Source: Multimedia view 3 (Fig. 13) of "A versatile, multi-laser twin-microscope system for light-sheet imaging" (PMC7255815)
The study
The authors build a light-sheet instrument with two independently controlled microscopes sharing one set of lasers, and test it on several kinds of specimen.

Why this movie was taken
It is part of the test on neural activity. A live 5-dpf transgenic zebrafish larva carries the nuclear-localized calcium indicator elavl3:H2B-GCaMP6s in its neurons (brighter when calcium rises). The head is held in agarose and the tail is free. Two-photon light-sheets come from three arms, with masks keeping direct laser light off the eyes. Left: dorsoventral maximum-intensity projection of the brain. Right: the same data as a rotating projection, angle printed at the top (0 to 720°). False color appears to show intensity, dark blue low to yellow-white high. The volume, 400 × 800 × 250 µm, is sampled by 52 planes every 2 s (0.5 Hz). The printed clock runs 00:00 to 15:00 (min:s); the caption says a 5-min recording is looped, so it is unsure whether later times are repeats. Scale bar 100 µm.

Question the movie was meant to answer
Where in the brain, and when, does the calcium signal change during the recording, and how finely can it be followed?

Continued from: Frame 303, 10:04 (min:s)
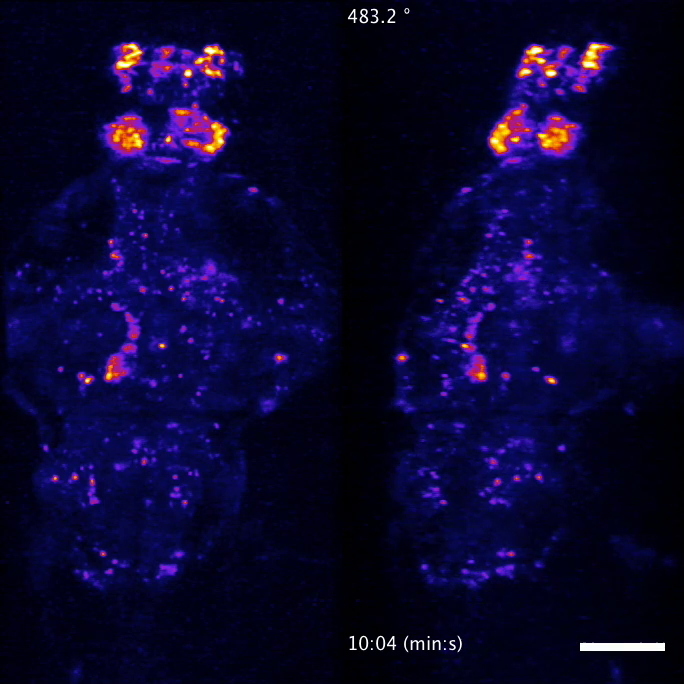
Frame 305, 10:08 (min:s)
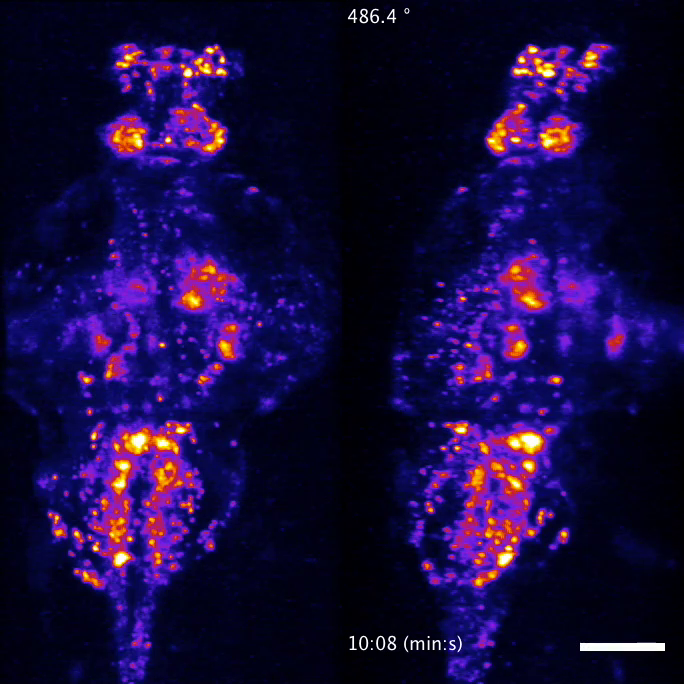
The hindbrain motor-like bout begins again, exactly as at 00:06 and 05:06, so this is the same recorded event and not a third bout. At 10:06 the ventral clusters behind the midbrain–hindbrain boundary lead in brightness, and scattered rear hindbrain nuclei on both sides are also lit before the middle of the columns fills in at 10:08. Distant hindbrain groups rise nearly together, and any front-to-back order is too brief to resolve, all the more because the volume shown at 10:00–10:04 was a single one held for three frames.

Some neurons fall as the bout rises. A lone cell at the lateral midbrain edge dims over both steps and nearly vanishes, and one front forebrain patch weakens by 10:08 while the other brightens. Motor-linked inhibition could pause these cells. The brain shifts by no more than about half a micrometre, too little to explain such losses.

The dorsal midbrain chain loses only about a tenth of its signal. So small a change in a structure that joins no other event fits a high baseline, or surface fluorescence that is not neuronal, at least as well as tonic firing that is briefly inhibited.

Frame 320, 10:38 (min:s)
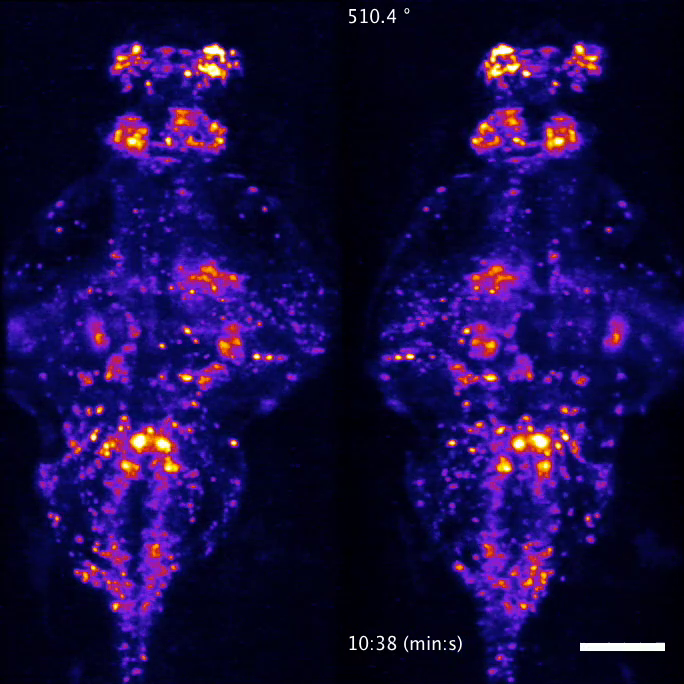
The hindbrain bout shifts from one column to the other as it fades. This is still the 00:08–00:38 event replayed. The initially stronger column peaks at 10:10–10:12 and has lost about half its GCaMP6s signal above baseline by 10:28. The opposite column peaks later, near 10:20, leads through 10:24–10:28, then dims markedly by 10:32, and the two are level at 10:38. Because the lead reverses before evening out, the later column probably kept firing for longer. A shift in motor drive from one side to the other is possible, but the tail is unseen.

The deep midbrain groups fade more gradually: the weaker partners decline over the whole interval without a sharp switch-off, and the stronger side keeps its front part active. A short row of lateral midbrain neurons, probably tectal, brightens by 10:20–10:24 and stays lit, so its activity outlasts the columns.

Two compact pairs of ventral clusters behind the midbrain–hindbrain boundary persist almost symmetrically, with small nuclei beside them now clearly lit. They probably belong to a circuit with slower dynamics than the columns, although the brightest nuclei are saturated in the display.

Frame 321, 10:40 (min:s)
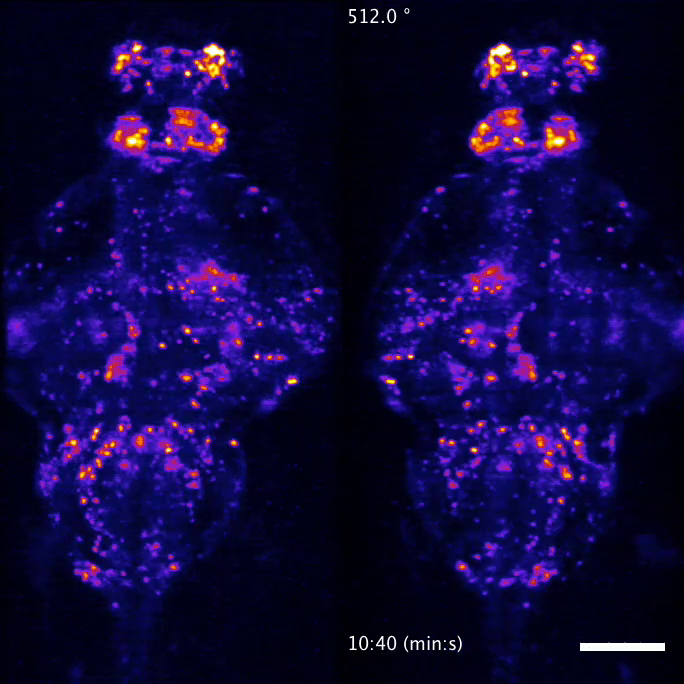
The ventral hindbrain bout population falls silent while the front of the curved columns is already lighting up. This is the drop of 00:40 and 05:40 again, not a third event. GCaMP6s signal is lost from both motor-like columns and the anterior cord. The paired ventral clusters shrink to one modestly bright patch and faint remnants.

The two-sided pattern emerges unevenly. A beaded arc of nuclei on the chain's side brightens over most of its length, while only about a fifth of the matching sites opposite rise. The columns seem to begin switching on by this step, one side ahead, rather than only after the bout.

The deep midbrain groups all dim, and the cluster beside the chain loses half its signal. In contrast, the row of lateral midbrain neurons stays lit, a nearby cell at the rear midbrain edge newly brightens, and the rear hindbrain groups keep about two thirds of their signal. The loss is therefore specific to certain populations, although its abruptness still suggests a few missing seconds, in which case the order of switching off and on is unresolved.

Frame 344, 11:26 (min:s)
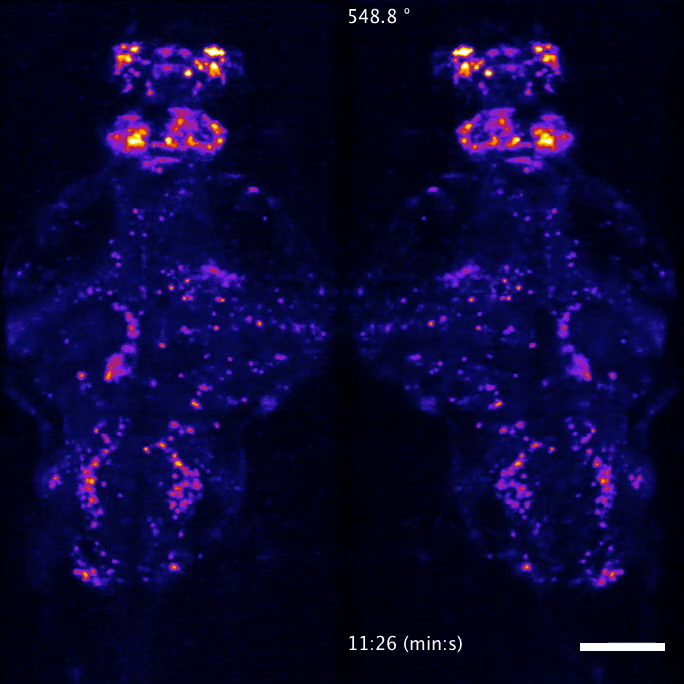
The hindbrain changes over from the ventral, near-midline bout population to the curved columns, replaying 00:40–01:26, so this adds detail, not a repeat test. The deep midline cells are almost dark by 10:48, when both columns are already bright. The column on the chain's side lights up first and stays slightly brighter through 11:18, and from about 10:56 a weak lateral hindbrain group switches on beside it without an equal partner. The firing is two-sided but biased, perhaps by uneven shared input.

Midbrain groups shut down at different rates. The cluster beside the chain is lost within 8 s, whereas the deep asymmetric group fades over tens of seconds, suggesting tapering firing there.

Between about 11:08 and 11:26 both columns lose roughly a third of their brightness and one front forebrain patch dims, while the chain falls by only a few percent and the probable habenulae hardly change. Such unequal losses rule out a general drop in light as the main cause; firing in the columns is probably tapering.

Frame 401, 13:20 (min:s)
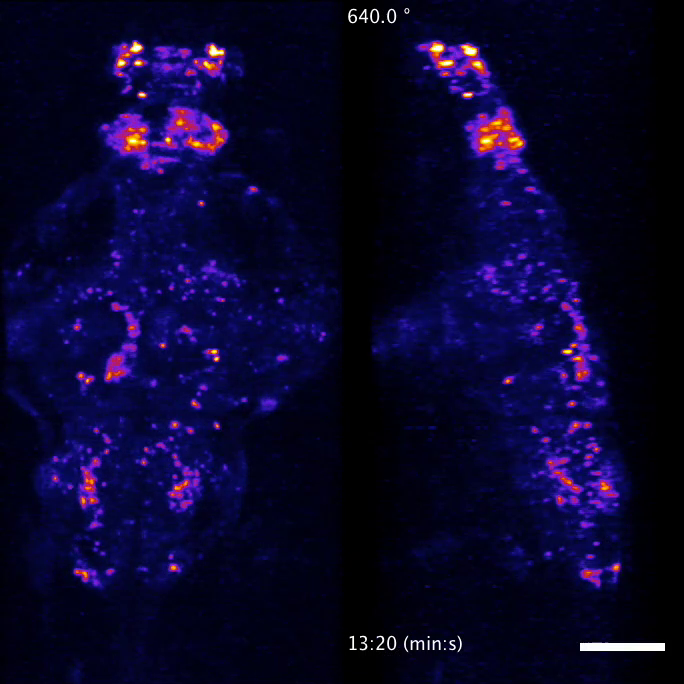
The curved hindbrain columns fluctuate about a plateau, while small groups elsewhere take brief turns; this is 01:26–03:20 replayed. The columns are slightly brighter again by 11:44. Around 12:24 both weaken as the lateral hindbrain group on the chain's side flares, then partly recover by 12:42 after that group has faded. This opposite timing argues against a change in light and suggests shifting local drive, perhaps mutual inhibition. By 13:20 the front ends of the columns have dimmed but their cores remain nearly as bright as at 11:26.

The near-edge-on view shows column nuclei from the dorsal surface down to tens of micrometres, so the columns are thick dorsal groups rather than a surface layer.

Both front forebrain patches fade together to less than half at 11:48 and are largely back within 8 s, without a matching change in the columns. A front-hindbrain cell is bright at 13:00 and has faded by 13:20, when the probable tectal assembly, a few nuclei lying slightly below the chain's level, and a cell behind the forebrain patches are lit. Their staggered timing suggests separate local circuits. The deep front midbrain group stays dim, while the persistent chain argues against general bleaching.

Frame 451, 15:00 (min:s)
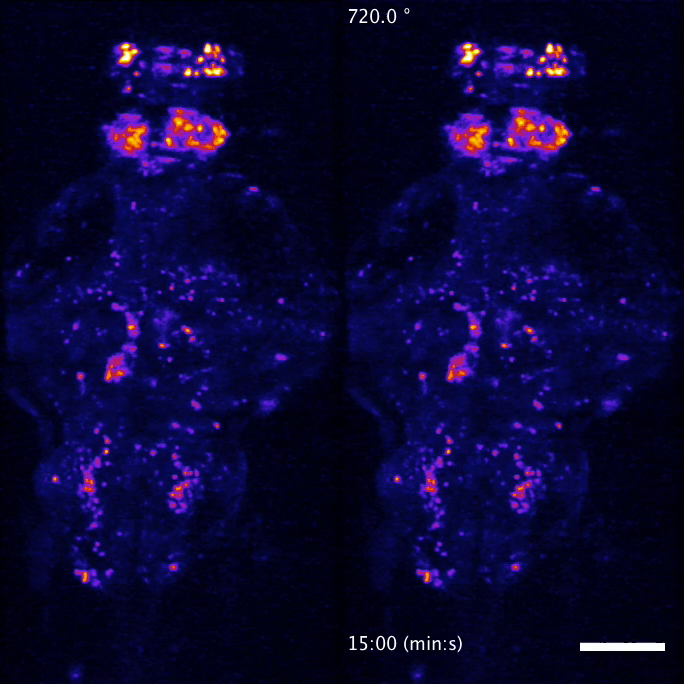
The hindbrain columns weaken together on both sides and then recover in this replayed stretch (03:20–05:00). From about 13:50 their cores lose GCaMP6s signal slowly, reaching a low, about a third below, at 14:24–14:26. Two front hindbrain nuclei on the chain side and one near the midline start to flare at 14:22, just as that low is reached. By 14:46 the flares have faded, and the cores regain most of their signal by 14:58. The midbrain chain stays bright throughout, so lost light is unlikely. A shared drop in drive or brief inhibition could explain the dip; since it begins before the flares, those cells probably do not start it.

The tectal assembly brightens to a peak at 13:28–13:32 and is gone by about 13:50. Its shutdown takes under 20 s, close to what firing that stops within a few seconds would give with this sensor. A neuron beside the chain's rear flares from about 14:34 to 14:46 and is dim by 15:00.

In the probable habenula with the dark centre, a few spots near the edge of that centre are bright by 15:00. The centre narrows but does not disappear, so neuropil ringed by newly active cells still fits. Both columns remain active at the end, where the last frame continues the recording by one step instead of restarting the loop.

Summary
The larval brain shifts between distinct active populations, reported by nuclear GCaMP6s as firing raises calcium. The frames repeat exactly every 5 min, so each event counts once, and about a quarter of them merely hold the previous volume, including the first three. A large bout appears at 00:06 in ventral clusters behind the midbrain–hindbrain boundary, paired hindbrain columns, anterior cord and lopsided deep midbrain groups. It resembles a motor command, but the tail is unseen. One column peaks at 00:10–00:12, the other near 00:20; both fade by 00:38 while the ventral clusters persist. Most of this signal drops at 00:40, faster than the sensor decays, so a few seconds may be missing. More dorsal curved columns are already lighting up then. They peak near 00:50, lose a third to a half by 01:30, then hold a fluctuating plateau to the end of the recording. Small groups take brief turns: both front forebrain patches pause together near 01:48, a lateral hindbrain group flares around 02:24, and a probable tectal assembly fires at 03:20–03:40. The probable habenulae stay bright but change locally.

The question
The movie answers this partly. It shows clearly which regions change and when: 00:06–00:20 for the bout's build-up, 00:40–01:30 for the changeover to the curved columns, 01:42–01:56 for the forebrain pause, and 03:20–03:50 for the tectal assembly. The rotated views separate dorsal from ventral populations. Many sparse nuclei can be followed singly, but crowded ones merge in projection. Timing is limited to 2 s at best, to 6 s at the bout's start because of held frames, and further by the nuclear sensor (decay constant 3.5–4.1 s in other larvae, PMC8154985), so spikes and starting sites are unresolved. Display saturation and the 00:40 step limit decay measurements. The loops test no repeatability, and the projections give no calibrated traces. The bright one-sided midbrain chain varies by only about a tenth, so it may be baseline or non-neuronal signal.

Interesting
1. Dorsal curved columns brighten as the ventral bout population falls silent (00:40–00:50), the chain side first. This could be release from motor-linked inhibition or shared input. The changeover is clear, but its cause is a guess. Record the tail over many bouts, then silence the ventral cells optogenetically and see whether the columns switch on.

2. During the bout, the initially stronger hindbrain column is overtaken by the opposite one, which peaks about 8–10 s later. Motor drive may shift sides; turning circuits with mutual inhibition are known in this region (PMC4841782). Confidence is moderate, because slow decay and a single event limit the comparison. Test it with faster imaging, unsaturated left–right traces and tail angles.

3. Both front forebrain patches fade to less than half by 01:48 and rebound within seconds, while the habenulae and hindbrain barely change. A shared input may pause and restart. That it happened is clear, since lost light would dim everything; its cause and repeatability are unknown. Longer recordings with atlas registration would show whether such pauses recur and whether they follow olfactory or motor events.

